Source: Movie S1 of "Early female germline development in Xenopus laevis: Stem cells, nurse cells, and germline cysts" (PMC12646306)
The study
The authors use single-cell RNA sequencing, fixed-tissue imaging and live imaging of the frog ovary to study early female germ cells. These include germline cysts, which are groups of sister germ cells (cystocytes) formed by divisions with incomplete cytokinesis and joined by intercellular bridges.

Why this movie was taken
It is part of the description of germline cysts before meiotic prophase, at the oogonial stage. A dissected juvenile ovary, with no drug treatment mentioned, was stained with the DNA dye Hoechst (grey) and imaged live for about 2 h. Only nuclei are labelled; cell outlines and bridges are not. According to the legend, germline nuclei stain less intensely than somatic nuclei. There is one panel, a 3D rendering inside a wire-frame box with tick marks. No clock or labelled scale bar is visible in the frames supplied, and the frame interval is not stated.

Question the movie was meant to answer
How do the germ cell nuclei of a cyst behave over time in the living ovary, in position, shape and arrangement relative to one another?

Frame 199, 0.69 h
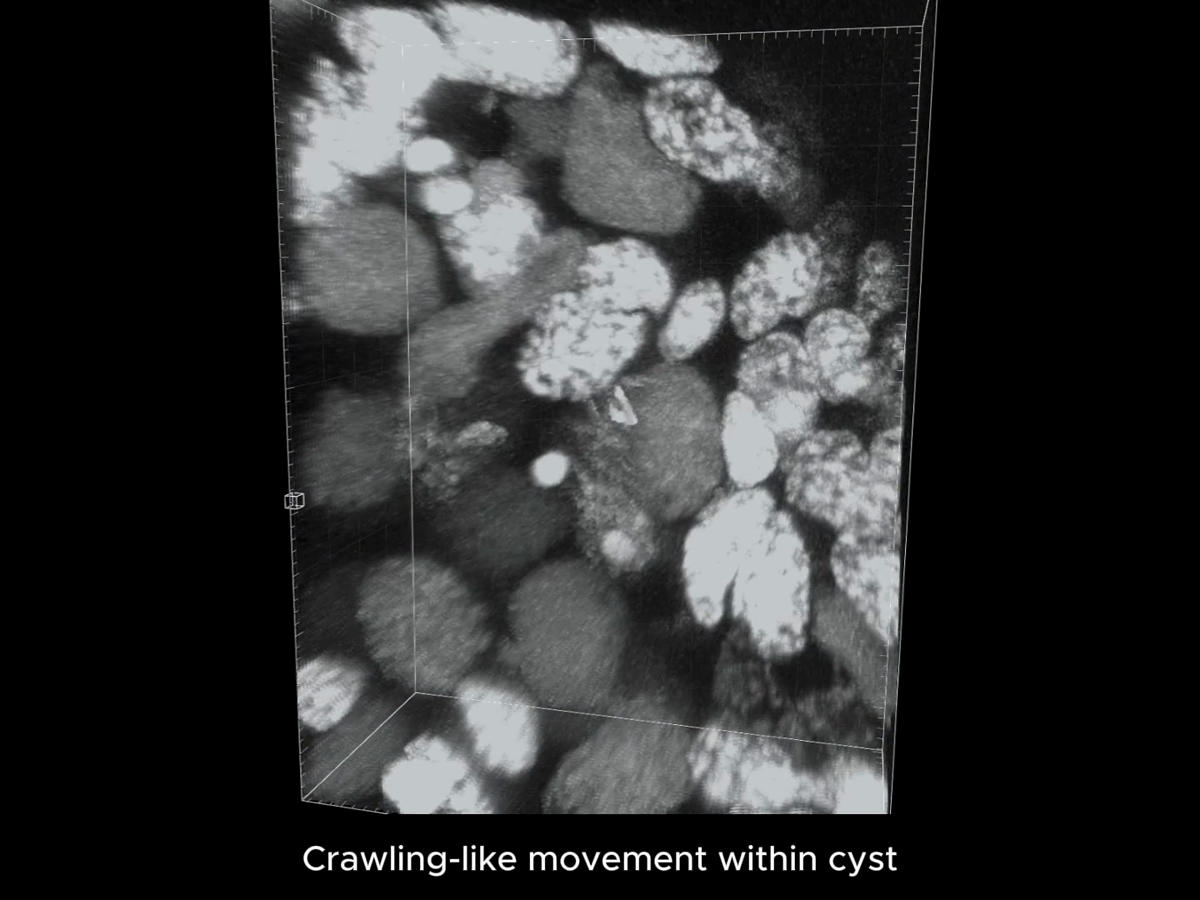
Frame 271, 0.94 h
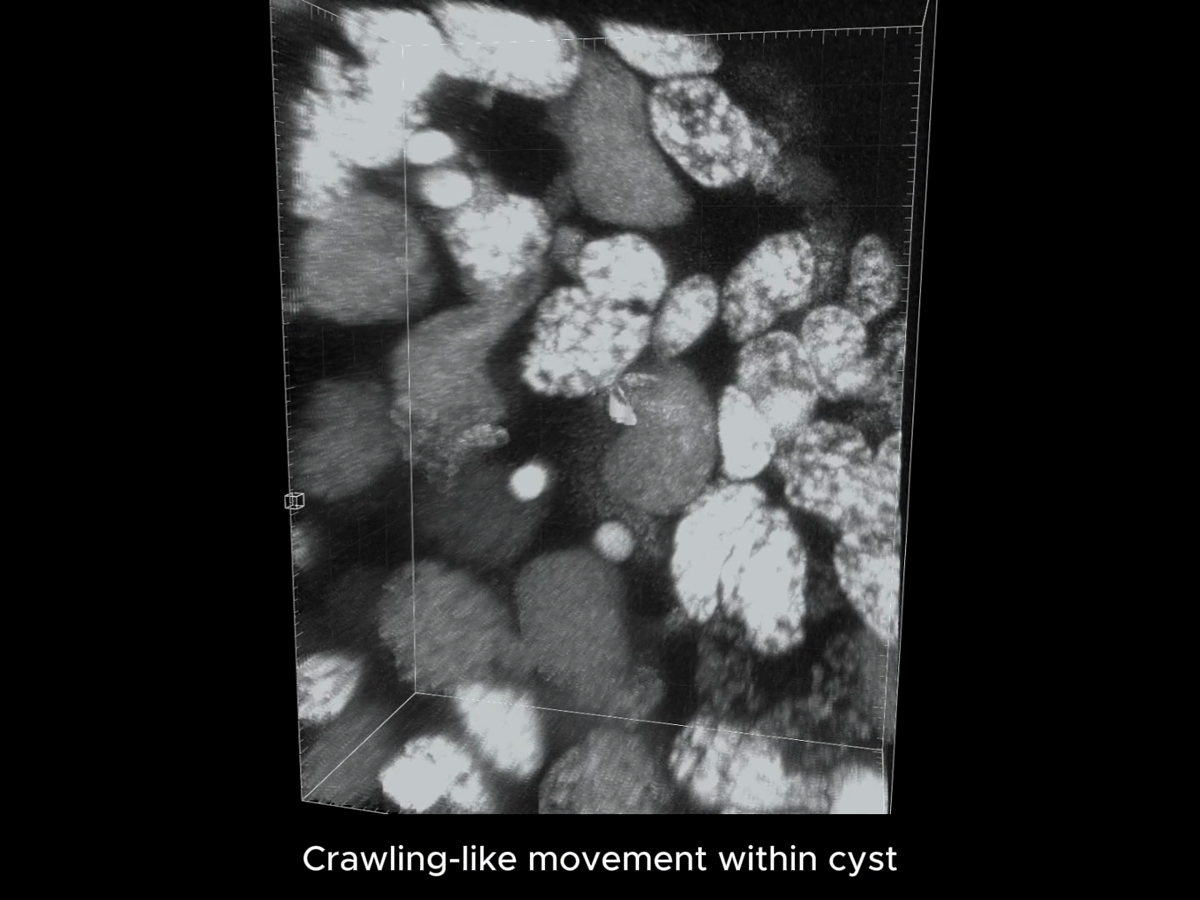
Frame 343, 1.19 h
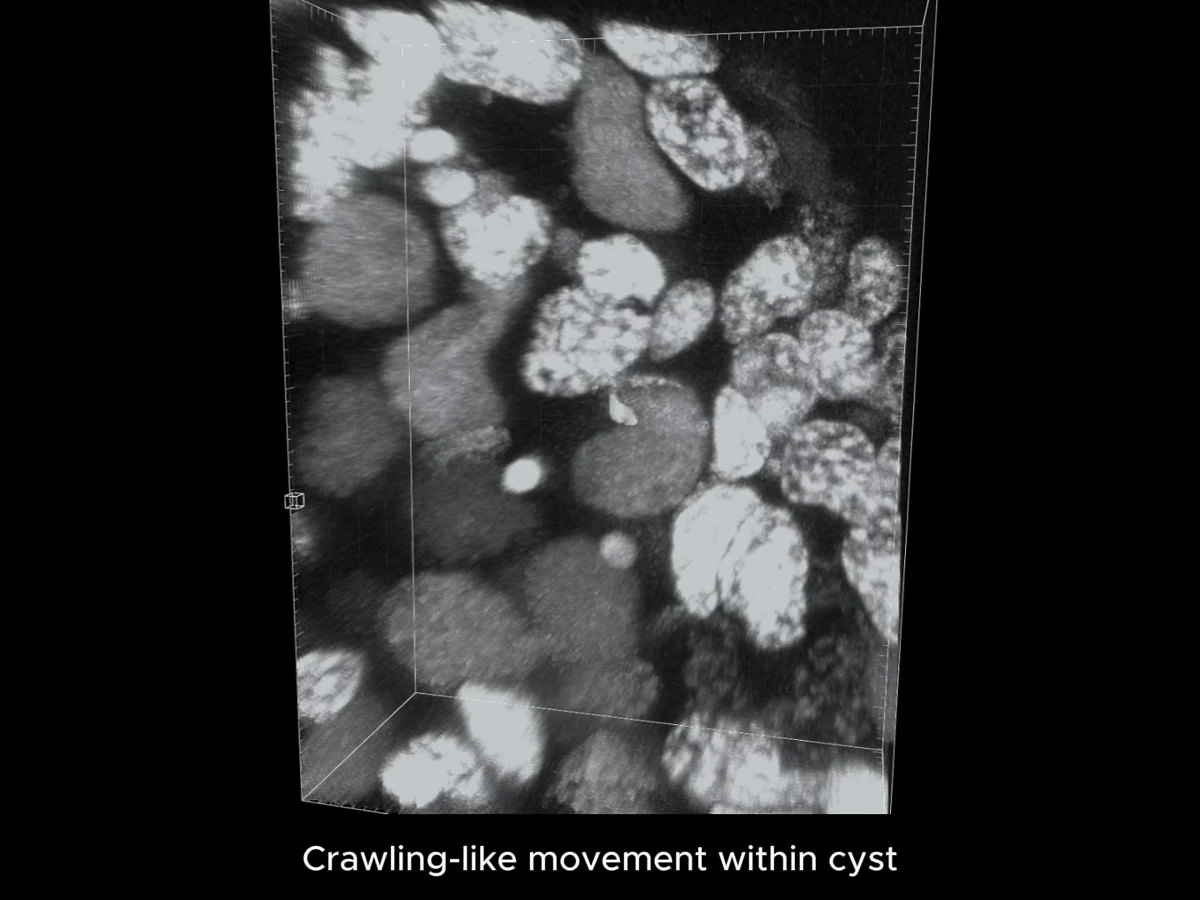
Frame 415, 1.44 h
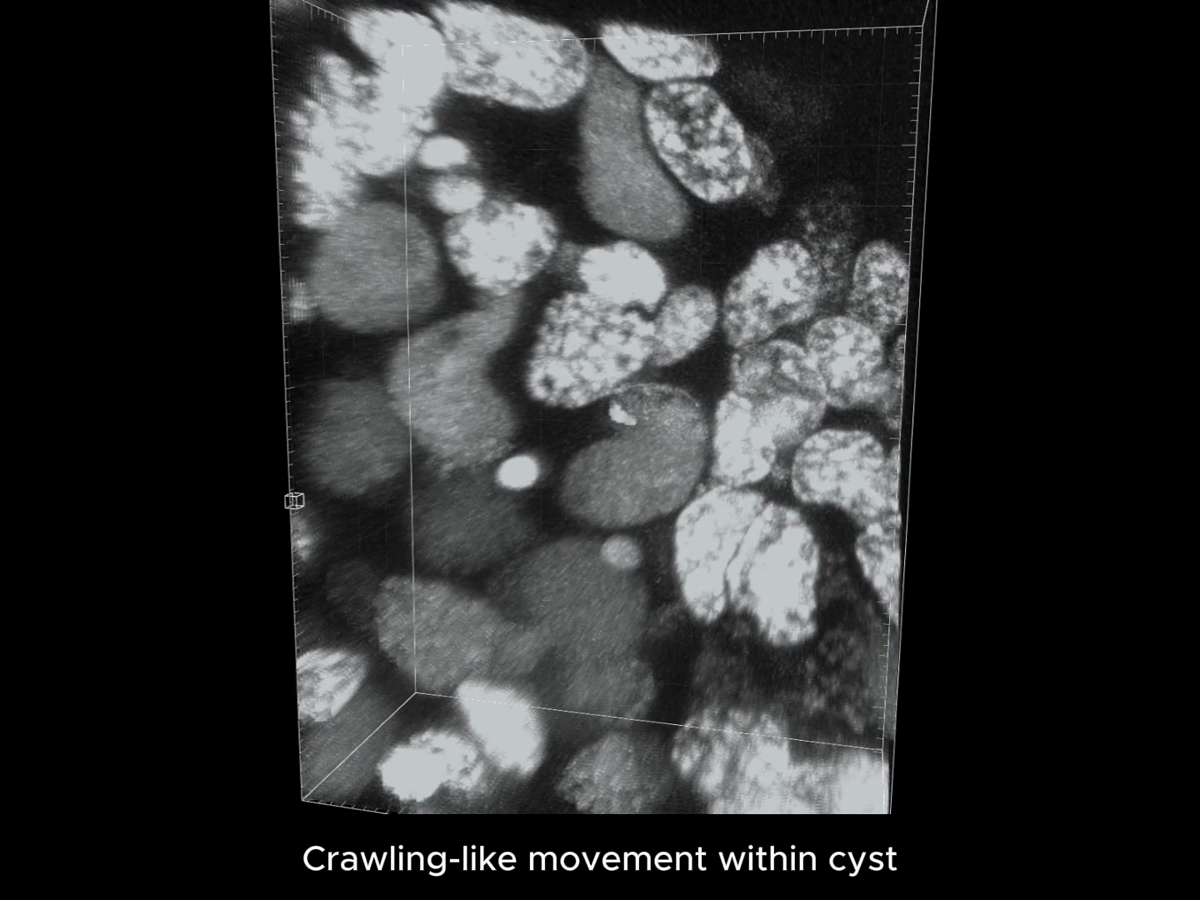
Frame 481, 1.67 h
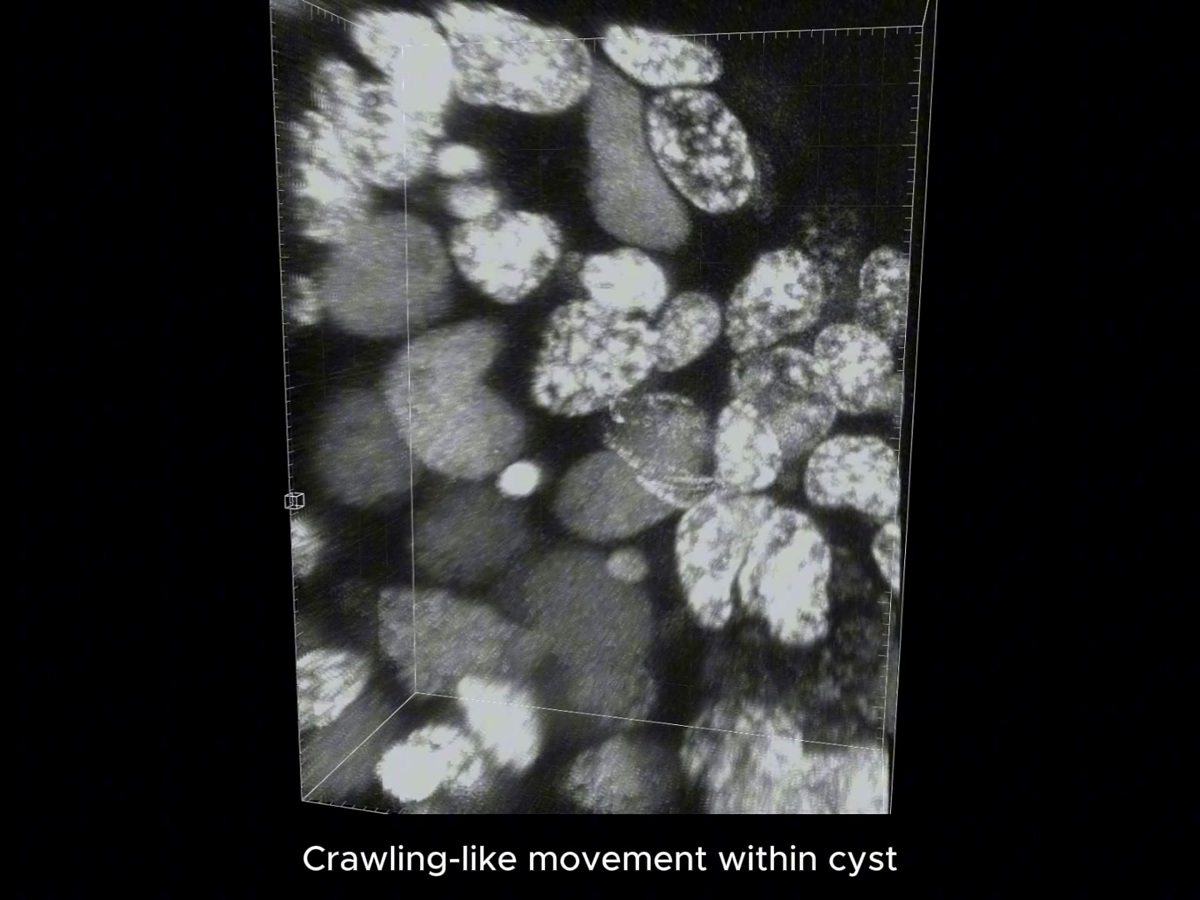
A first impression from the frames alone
A small pale DNA body joined to the tail appears to be left behind, then fades. Seen: the tail ends in a small knob at about 0.74 to 0.80 h. By about 0.85 h the knob looks separate, it stays between the somatic nuclei as the tail withdraws, and it becomes faint by about 1.6 to 1.7 h. The notes treated it as probably an uncovered neighbour, but its apparent continuity with the tail deserves a test. Known from other work: nuclei squeezed through constrictions can bleb, rupture or shed chromatin. Inference: the oogonium may have lost a nuclear fragment, which would matter in a germline cell. A neighbouring nucleus drifting out of depth, or the small round body that hides behind the adjacent somatic nucleus, could look the same.

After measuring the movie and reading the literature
Pale body behind a squeezing nucleus, origin unsettled
As one frog germ cell nucleus pulls its tail out from between two body cell nuclei, a small pale DNA body is left showing in the gap; the flattened view cannot say whether it is a torn-off piece, but an uncovered neighbouring nucleus is somewhat more likely.

The tests that would settle this could not be run. They are z-slices under the tail, DNA content before and after, and markers of envelope and cell identity. What follows is one event in one nucleus in one movie.

An oogonial nucleus squeezes between two bright somatic nuclei and draws out a tail. A small pale knob becomes distinct at its tip around frames 205-223, separates in projection by frames 247-259 and stays in the gap after the tail has gone. The grey level joining knob and tail falls from 102-108 to 74-86 over about four time points. The first reader's observation holds; whether DNA was lost is not shown.

Several measurements suit a fragment. Knob and tail are equally bright when they part. The upper edge runs on smoothly from the tail tip, and the knob's speckles were absent at k26-29, so no separate body was seen beforehand. The knob's grain is no coarser than an oogonial nucleus's rim (7.4 against 7.1).

Others suit a neighbour being uncovered. The grain is coarser than that of the nucleus that filled the same gap (5.8) and of the interiors of four oogonial nuclei (4.8-5.7). By eye the knob never rounds up and keeps a four-sided, gap-filling outline. Its main fading, from 98 to 43, coincides with a clipped somatic nucleus returning to view, 587 to 2,885 bright pixels. Movement in depth through a clipped volume would explain both, but these are two slow trends, and the slower early dimming from 112 to 98 lacks such a match. One oogonial nucleus kept its brightness while another lost about 14%. The published panels show that somatic nucleus whole, which supports clipping.

Three arguments I first used were dropped on re-checking: that the knob narrows with the gap, that it moves exactly with the somatic nuclei, and that early speckles favour a neighbour.

The knob is visible as a dim patch in Fig. 3B at 44.5 min, unmarked. The paper speaks of crawling and cyst stretching, and text searches found nothing on nuclear fragmentation. The nearest paper opened shows a split nucleus in a confined mouse primordial germ cell; hybrid frog gonocytes bud micronuclei without squeezing.

My judgement: uncovered neighbour 50%, fragment 18%, lobe joined out of plane 14%, part of a flanking nucleus 13%, debris or other 5%. The "artefact" label means a projection effect and is a lean. The raw z-stack for k28-45 would decide.

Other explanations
1. A true nuclear fragment pinched off, about 18%. For: smooth continuity with the tail tip, equal brightness, connection thinning over about 3-4 time points in a narrow gap; pattern not seen before k30. Against: coarser grain than the nucleus interior, no rounding, main fading coincident with re-entering material.
2. A lobe of the same nucleus joined out of the projected plane, about 14%. For: the paper calls germline stem cell nuclei polymorphic. Against: it does not follow when the main body withdraws by about 1.7 h. Not tested in depth.
3. An edge or dim part of a flanking somatic nucleus, or blur between them, about 13%. For: no dark rim seen on its right, bridge-like look in Fig. 3B, and the same direction of drift as the right somatic edge. Against: own speckle and a dark strip on its left at about k44-58.
4. Dying-cell debris or the round pale ball, about 5%. Against: the ball is seen elsewhere at the same time, near (485,190) at k33-41. Debris was not tested.

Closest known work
Nearest: PMC12998503 (opened, passages). Mouse primordial germ cells under confinement: one nucleus shown split in two, rupture or other abnormalities rare (<1%), cells fragmenting. Same: confined germ cell nucleus. Differs: mouse, embryonic migration, often whole-cell fragmentation.
- PMC5959867 (opened, passages): micronuclei as buds from interphase nuclei in hybrid Pelophylax gonocytes. Same: frog oogonia shedding DNA. Differs: hybrid genome elimination, 0.8-4 micrometre bodies inside the cell, no squeezing, said not to occur in the parental species.
- PMC13226715 (opened, passages): live mouse fetal ovary, blebbing and nuclear rotation; no shed nuclear piece in the passages read.
- PMC3206950 (search result only): interphase nuclear budding in cultured cells.
Left as new only if the fragment reading were proved: live shedding by a crawling oogonium in a non-hybrid frog ovary. Not shown here.

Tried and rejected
An automatic knob mask merged with tail or dark rims and failed after k75 even when refined; gap-tracked intensity was used. An unmasked texture measure was contaminated by bright neighbours and replaced by a masked one, whose rim control still overlaps the knob. A check returned no output. Withdrawn on re-checking: that the knob narrows with the gap (edge positions in a check do not show clear narrowing, for example 58 px at k50 and 55 px at k82 at y=265), that it moves exactly with the somatic nuclei (knob centre moves about 11 px from k49 to k71, the right somatic centre about 3 px), and that early speckles favour a neighbour. DNA balance was not attempted because the nucleus is partly hidden and clipped.

